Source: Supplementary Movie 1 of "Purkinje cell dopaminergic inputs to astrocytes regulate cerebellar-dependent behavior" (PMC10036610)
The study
The authors examine dopamine in the mouse cerebellum, in particular whether and how it acts on Bergmann glial cells, the main cerebellar astrocyte type, using acute brain slices, drugs, recordings and behaviour.

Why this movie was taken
It is part of the test of a dopamine D1 receptor agonist on spontaneous calcium signals. An acute cerebellar slice (300 µm, from a mouse 2-3 months old) expresses the calcium sensor GCaMP6f in Bergmann glia, delivered by AAV under the gfaABC1D promoter (brighter when calcium rises). Single grey-scale panel, LED-excited fluorescence, EMCCD camera. The recording covers 10 min: 2 min of baseline, then SKF83822 (D1 agonist) is bath-applied. Slow spontaneous signals were captured at 1 frame per s according to the methods; how the file's frames map to real time is unsure. No clock, scale bar, drug mark or structure label is seen in the first and last frames.

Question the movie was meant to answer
Do spontaneous calcium signals in Bergmann glia differ between the baseline and the period with the D1 agonist, and if so how?

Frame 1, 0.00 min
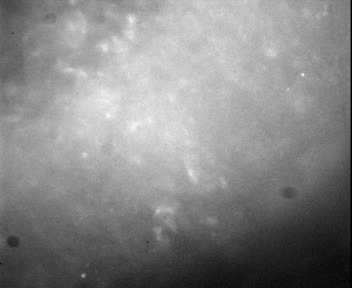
Bergmann glia are the radial astrocytes of the cerebellar cortex: their somata sit among the Purkinje cells, and their processes cross the molecular layer to the pia, wrapping Purkinje dendrites and synapses with fine leaflets. They are electrically quiet, so much of their signalling is carried by calcium. Other work shows transmitters such as noradrenaline and ATP driving Gq receptors, IP3 and release from the endoplasmic reticulum, while glutamate also admits calcium through AMPA receptors. D1 receptors classically act through Gs and cAMP instead, and SKF83822 is known to favour that route. The experiment therefore asks whether D1 activation changes ongoing calcium signals, perhaps because PKA sensitises IP3 receptors, or indirectly through neurons.

By its place in the recording, this is drug-free baseline. GCaMP6f gives a diffuse glow across much of the slice, as expected from densely interwoven fine processes blurred together in widefield, with a few compact spots and short curved segments standing out. These are probably process stretches or somata with more sensor or higher calcium; one frame cannot separate the two. No large patch stands out as an obvious calcium burst. The layers cannot be identified with confidence, and the dimmer margins may reflect weaker expression, tissue depth or uneven illumination rather than low calcium.

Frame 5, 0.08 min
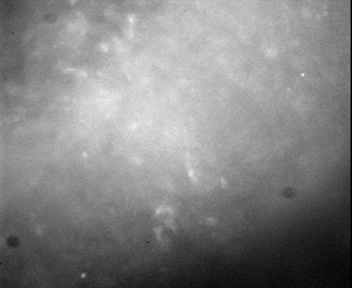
The Bergmann glia give no secure calcium event in these first five seconds of drug-free baseline; most of the change is a loss of fluorescence shared by the whole field. Brightness falls by a similar absolute amount everywhere, about 3% in the labelled tissue, and it does so even in the nearly empty margin. That pattern fits bleaching or settling of the light better than falling calcium.

On top of it, a compact spot within the brightest tissue loses about half of its contrast with its surroundings, which could be calcium being cleared at one process site by SERCA, plasma-membrane pumps and exchangers. A short patch beside it barely changes relative to its neighbours, and a curved process and a rounded spot nearby keep their contrast, so no shift of focus is involved. If the spot's fade is real, its slow pace need not be calcium alone: in ATP-stimulated cultured cells GCaMP6f stretched a store-release decay to about 9 s, against 2 s for a faster variant (PMC5138832). The spot is far smaller than a whole cell, so any signal here is local, and the rise before it was not recorded.

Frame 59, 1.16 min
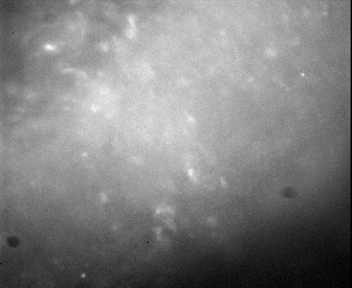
The Bergmann glia keep producing calcium signals in what should still be baseline: small domains switch on at different times while the tissue around them stays near rest. In the patchy, sparser tissue, one domain rises steeply from about 0.28 min, peaks near 0.36 min and is back to rest by about 0.54 min, then lights up again at 1.14-1.16 min at the same site with comparable strength. A second patch nearby flashes at about 0.46 min, and a neighbouring cluster peaks near 0.62 min and declines over the next 20-30 s. A fresh spot appears late in the brightest tissue, near where another domain had gone quiet.

Most onsets are scattered, which argues against one shared trigger such as a neuromodulator surge. Several separate sites do start close together at about 1.14 min, but the compressed movie updates faint detail only every few seconds, so that coincidence cannot be taken as true synchrony. Local release through IP3 receptors, perhaps prompted by nearby transmitter or ATP, would fit the small domains, and the repeat suggests that a store can recover within about 50 s. No spreading wave is visible. The curved process stays steady throughout, supporting dense sensor there. Any D1 effect must be judged against this vigorous ongoing activity.

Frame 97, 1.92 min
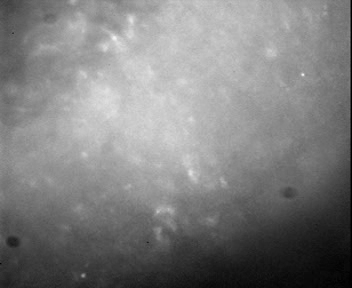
The Bergmann glia keep turning over local calcium domains as the nominal baseline ends: some shut off while others begin. The domain in the patchy tissue that flared at 1.16 min peaks near 1.20 min and is at rest by about 1.36 min, and the fresh spot in the brightest tissue is lost within about 8 s. The neighbouring cluster that was active near 0.62 min fires again from about 1.64 min and is a narrow strand by 1.92 min, probably calcium along a process stretch. A weak, elongated signal also returns at the flare's site near 1.88 min.

Broader and longer signals occur too, before any drug is due. A diffuse patch in the tissue beside the brightest area, several times the area of the flaring domain, is strongest near 1.44 min and fades over tens of seconds, suggesting that several overlapping processes rose together. The curved process brightens briefly around 1.50 min and then loses much of its length after 1.66 min, so my dense-sensor reading looks wrong for that part; prolonged calcium elevation fits better. Other bright structures hold steady, arguing against a focus shift. Such varied sizes and durations probably reflect different balances of IP3-driven release or calcium entry against clearance, and at this stage they are best read as spontaneous.

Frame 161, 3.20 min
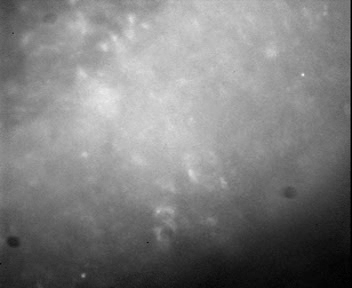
Bergmann glia now produce a calcium event larger than the earlier ones, while local activity continues elsewhere. Between the brightest and sparser tissue, a broad patch with a tapering extension begins as faint points near 2.94 min, is strong at 2.98 min and has faded by about 3.04 min, so it lasts only about 5 s. Its size, roughly twice that of the broad baseline patch, suggests that several neighbouring processes, or much of one cell, were recruited together, perhaps when ATP or IP3-driven release spread locally. In living mice, Bergmann glia show purinergic, radially spreading bursts (PMC8215280), but no expanding front is resolved here.

The rest of the pattern is familiar. The repeat-firing domain in the patchy tissue gives a weak rise near 2.16 min and a third strong flare at about 2.82 min, over before 3.00 min. A spot at the edge of the brightest tissue rises from 2.12 min, peaks near 2.22 min and fades only slowly. The broad glow there also strengthens a little over this interval, hinting at a modest sustained rise.

The agonist is nominally arriving, but wash-in takes time and its onset is unmarked. One larger event could still be spontaneous; a D1 effect would need sustained or repeated change.

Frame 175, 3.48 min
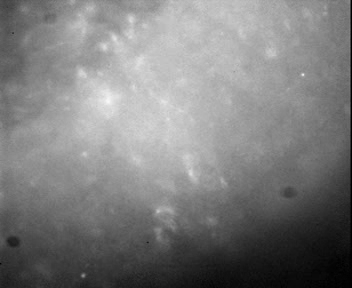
The Bergmann glia go back to small, brief calcium events, with no repeat of the large one. In the broadly labelled tissue beside the brightest area, a thin, straight strand lights up by 3.38 min and within about six seconds fades to a few weak points. Its shape suggests calcium rising along one fine process, perhaps a radial fibre, and the remaining points may be varicosities or leaflets that clear more slowly.

Inside the brightest tissue, a compact domain switches on by 3.44 min and persists at 3.48 min, when another small patch appears nearby. The curved structure toward the dark margin keeps its upper arc and lower loop unchanged, so its shape probably reflects dense sensor or steady calcium, and it serves as a check that focus has not moved.

The wider glow does not keep climbing, which weakens my suggestion of a sustained rise. SKF83822 should be washing in, but this scattered activity still resembles baseline; any cAMP-dependent effect could be slower, and event rate cannot be judged from 17 seconds.

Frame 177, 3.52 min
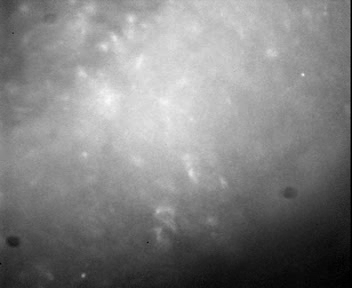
The Bergmann glia now begin a coordinated calcium rise across a large part of the labelled network, unlike the scattered small events so far. Within about two seconds the diffuse signal climbs by about 6%, most strongly in the broad tissue beside the brightest area, less in the brightest core, and it falls off gradually toward the edges. The curved structure and sparse margin barely change, so a brighter lamp or higher gain is unlikely. The smooth glow suggests that many fine processes rise together, probably including some below focus, blurred by widefield imaging. No travelling front is resolved, so recruitment is either near-simultaneous or too fast to follow here.

Local activity continues: a short patch near the brightest tissue sharpens, and one point on the earlier strand brightens as the rest fades into the glow.

The timing, about 1.5 min after nominal drug onset, would be compatible with a D1 effect. cAMP/PKA could sensitise stores, or neurons could release ATP or glutamate onto many glia. A spontaneous burst is just as possible: Bergmann glia in living mice show purinergic bursts without any drug (PMC8215280). Activity no longer resembles the scattered baseline pattern in this interval.

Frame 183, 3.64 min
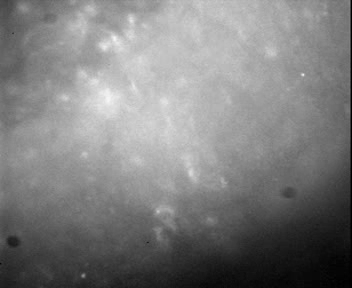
The Bergmann glia now clear the widespread calcium rise, so it was a transient burst rather than a step to a higher level. At its height it reaches roughly a third of the field. The diffuse signal in the broad tissue is near its peak at 3.54 min, halves within about two more seconds and is back to its starting level by 3.64 min, slower than its two-second rise. The brightest core peaks slightly later and is still raised. That asymmetry suggests brief, near-synchronous release or entry followed by pumping by SERCA and the plasma membrane across many fine processes. No retreating front is visible.

Local domains add to it. A sharp spot at the edge of the brightest tissue flares as the burst peaks, stays bright to about 3.60 min and is fading by 3.64 min, and a spot in the dim corner is strongest near 3.62 min. The short patch that sharpened during the burst fades by about 3.58 min, while a thin process segment close to it emerges from 3.56 min. A cluster beside the patchy tissue strengthens by 3.64 min. So local stores were not emptied everywhere, and some sites may have been primed by the burst.

One burst that ends within seconds is weak evidence for a D1 effect, since cAMP/PKA signalling usually lasts longer; repeated bursts would support drug-raised excitability.

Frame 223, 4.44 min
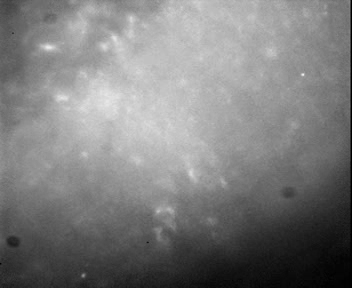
The Bergmann glia return to local signalling after the burst, and no second widespread rise occurs in this interval. Instead several slow events overlap. The cluster beside the patchy tissue goes on rising to about 3.72 min and then declines for more than half a minute, the spot in the dim corner falls over a similar time, and the compact core of the brightest tissue gradually loses its peak. Calcium that stays up this long suggests continuing release or entry that pumps only slowly overcome. The thin segment breaks into points, brightens again near 3.84-3.90 min and is lost by 4.18 min.

Activity also builds in the neighbouring, dimmer tissue. A small domain there stays mildly raised after the burst, dips near 4.00 min, then climbs from about 4.1 min and is still high at 4.44 min. Beyond it, the repeat-firing domain of the patchy tissue gives a weak rise near 3.98 min and a fourth strong flare by 4.44 min, about 100 s after its last one, again elongated as if calcium filled a process stretch.

That site's return is no faster than in baseline. Slow events clustering after the burst could reflect lingering ATP or IP3, or cAMP/PKA prolonging release, but one such cluster cannot separate these.

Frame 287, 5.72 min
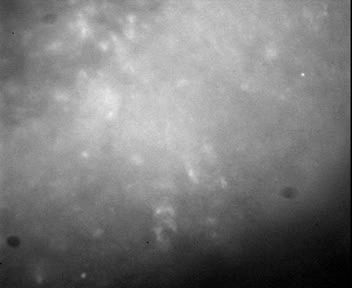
The Bergmann glia keep up asynchronous local calcium signalling, with repeated and long-lasting events but no second widespread burst. The repeat-firing domain that flared near 4.46 min is off by 4.66 min, then returns weaker and broader near 5.1-5.4 min before fading, as if a partly recovered store released again or calcium entry resumed. Its neighbour peaks near 4.52 min and declines for more than a minute, too slow for the sensor alone, so calcium itself probably stays elevated there.

At the edge of the brightest tissue, one compact domain rises from 4.92 min, peaks near 5.04 min and is gone by about 5.35 min. As it fades, a second spot beside it comes on by about 5.2 min and is still present at 5.72 min, so two adjacent process sites take turns, one brief and one sustained. A patch in the upper patchy tissue is also raised around 4.9 min. Faint domains glow in the sparse margin late on, where small events had also occurred during baseline.

These long events could reflect D1-raised excitability through cAMP/PKA, but baseline also had varied durations and the same kinds of site, so the evidence remains suggestive.

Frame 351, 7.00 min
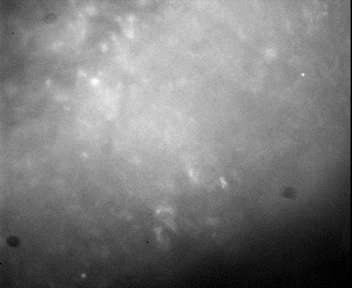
The Bergmann glia continue with local calcium events, and no widespread burst recurs. Near 5.84-5.90 min several domains of the patchy tissue rise within a few seconds of each other, including a weak rise at the repeat-firing site, which hints at a shared local trigger such as ATP; the movie cannot time the onsets finely enough to prove it. One of them, a compact domain at the tissue's upper edge, stays bright until about 6.45 min and is off by about 6.84 min. A plateau of more than half a minute means release or entry keeps pace with clearance. The repeat-firing domain then flares strongly at 6.28 min, its fifth large event, roughly 110 s after its last, while a neighbour toward the dim edge peaks near 6.08 min.

Other events are briefer: a thin segment along the edge of the brightest tissue stands out at 6.58 min and has largely faded by 6.78 min, and a sharp spot close by switches on near 6.84 min and is still strong at 7.00 min. Near the sparse margin, a small structure brightens in steps from about 6.25 min and remains bright, perhaps from slowly building calcium.

Several minutes into nominal drug exposure, these glia are still active. Long plateaus are more prominent here than in baseline, which would fit slower shut-off of release, but a gain in how often sites fire is not evident.

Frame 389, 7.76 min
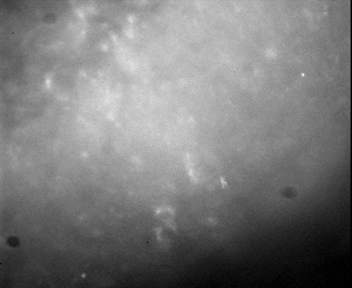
The Bergmann glia sustain local calcium signalling, and two neighbouring domains in the dimmer tissue beside the brightest area rise within the same few seconds yet clear very differently. The repeat-firing domain flares from near rest to a peak by about 7.10 min, dips near 7.22 min without reaching rest, flares again at once to a second peak near 7.30 min and is nearly off by 7.50 min. The doublet suggests that its store was not exhausted by the first release, or that entry restarted it. Its neighbour, already beginning before 7.00 min, steps up near 7.04 min and stays bright to 7.76 min. A shared trigger such as local ATP or transmitter is possible, but onset timing is not fine enough to exclude coincidence; the plateau suggests that release or entry continues at one site after the other has shut off.

The sharp spot bright at 7.00 min fades over 15-20 s, and another domain within the brightest tissue peaks near 7.38 min. A spot in the dim corner flares near 7.64 min. From 7.50 min a broader patch strengthens along the brightest tissue's edge, while a signal near the sparse margin lengthens into a strand, probably as calcium rises along more of one process.

No widespread burst occurs. Broader, longer events could fit D1-raised excitability, but baseline also had prolonged ones, so the drug's role remains unproven.

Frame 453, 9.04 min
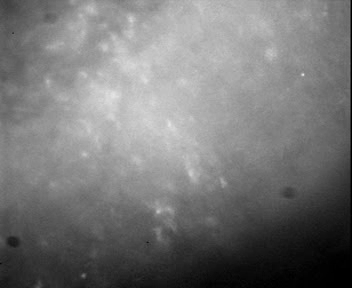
The Bergmann glia are still firing local, staggered calcium events about seven minutes after nominal drug onset, and no second widespread burst occurs. The broadest event is in the core of the brightest tissue: a compact centre with a diffuse halo peaks near 8.36 min and declines over about half a minute. That suggests a cluster of overlapping processes rising together, with slow clearance or continuing release or entry.

Elsewhere, a spot at the upper edge of the patchy tissue, the one that held a long plateau near 6 min, fires again at 7.98-8.18 min and has fallen by 8.40 min. The repeat-firing domain is faint at 8.62 min, strong at 8.82-8.90 min and fading by 9.04 min. Its long-lasting neighbour never drops back to rest between its rise near 7.0 min and its fall after 8.8 min, so calcium there really was held up for almost two minutes rather than fired repeatedly. The small structure near the sparse margin that brightened near 6.3 min also shuts off at 8.84-8.96 min, after more than two and a half minutes. Toward that margin, a strand appears by 8.62 min and shrinks to a point.

Plateaus this long need sustained release or entry. They could reflect cAMP/PKA prolonging release, but the early curved process also stayed bright for more than a minute and a half without drug.

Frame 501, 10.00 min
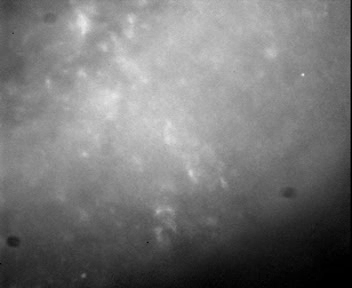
The Bergmann glia end the recording with a strong local calcium event, not a second widespread burst. In the patchy tissue, a site that creeps up from about 9.4 min jumps at 9.62-9.68 min, stays high to about 9.88 min and has shrunk only partly by 10.00 min; its core reaches the top of the display range near 9.7-9.8 min, so the true peak is hidden. The compact core and halo suggest several overlapping processes, or much of one cell, releasing calcium together once a slow local build-up passed a threshold. A smaller flash had occurred at this site in baseline.

Other sites keep their own timing. The stretch of curved process that went dark late in the baseline lights up again as a spot from about 9.12 min and fades by 9.52 min, so it is still able to signal. A diffuse patch in the dim margin peaks near 9.72 min, and a strand toward the sparse tissue brightens by 10.00 min.

Activity thus persists under nominal D1 stimulation. Across the recording, distinct local events come about as often with the agonist as in baseline, and the repeat-firing domain flares no more often. The single burst and some long plateaus could reflect raised excitability, but a drug effect would need more slices, vehicle controls and D1 blockade.

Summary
Bergmann glia signal largely through calcium, raised by release from stores or entry across the membrane and cleared by pumps. Here their processes produce small, staggered events throughout. One domain in the patchy tissue fires strongly again and again at the same place: near 0.36, 1.20, 2.82, 4.46, 6.28, 7.1-7.3 (a doublet) and 8.88 min, usually 50-110 s apart. In baseline, a broad diffuse patch also peaks near 1.44 min, and a bright curved segment holds its signal for over 1.5 min before losing it. After nominal drug onset at 2 min, a larger patch lights for about 5 s near 2.98 min. At 3.50-3.54 min calcium rises by about 6% in the broad tissue and reaches roughly a third of the field, then falls over about five seconds with no travelling front; this is the only such burst in the recording. Local signalling continues, with long plateaus (5.86-6.45 min, about 7.0-8.8 min, and more than 2.5 min at a site near the margin) and a strong final flare from 9.6 min. The glia thus combine local release at preferred sites with one brief collective burst of unknown trigger.

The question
This movie answers the question only partly. Distinct local events occur at a similar rate before and after nominal drug onset: the stronger ones number about 9 per minute in baseline and 8 per minute afterwards, and no clear rise in frequency appears with stricter or looser criteria. The repeat-firing domain flares about once a minute in baseline and no faster later. What differs is modest: one widespread burst, and more tissue active at once around 6-7.7 min, from long plateaus and repeated flares. Baseline lasts only 2 min, too short to exclude rare bursts or long plateaus there, and the overall glow falls by about 10% rather than rising. Drug arrival is unmarked, and one slice without vehicle or D1 blockade cannot establish cause. The companion recording with 2-APB is almost silent in both periods, which fits store release through IP3 receptors. It is another slice, however, with 2-APB present from the start, and that drug also acts on store-operated entry (PMC7460636) and TRP channels (PMC6018633), so it does not isolate the D1 effect.

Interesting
1. Many processes rise together at 3.50-3.54 min while the sparse margin barely changes, and slow local events follow at several sites. Shared transmitter or ATP drive, or gap-junction coupling, could explain it; purinergic bursts are known in living mice (PMC8215280). I am confident of the burst, not of its cause or drug dependence. Faster imaging with tetrodotoxin, purinergic or glutamate blockers, and gap-junction block would help.

2. Two neighbouring domains brighten near 7.04 min, but one fires a doublet and is nearly off by 7.50 min while the other holds an unbroken plateau to about 8.8 min. Local clearance or continued entry may set duration. I am confident of the durations, less so of the shared start, because movie compression blurs onset times by several seconds. Two-photon imaging with SERCA inhibition or removal of external calcium could separate these explanations.

3. One site gives at least seven strong flares, suggesting a preferred release site with a refill time of about a minute or more, and its rhythm does not speed up under the agonist. I am fairly confident, although widefield blur can merge adjacent processes. IP3-receptor loss and labelled synapses would test whether store machinery or anatomy sets the site.

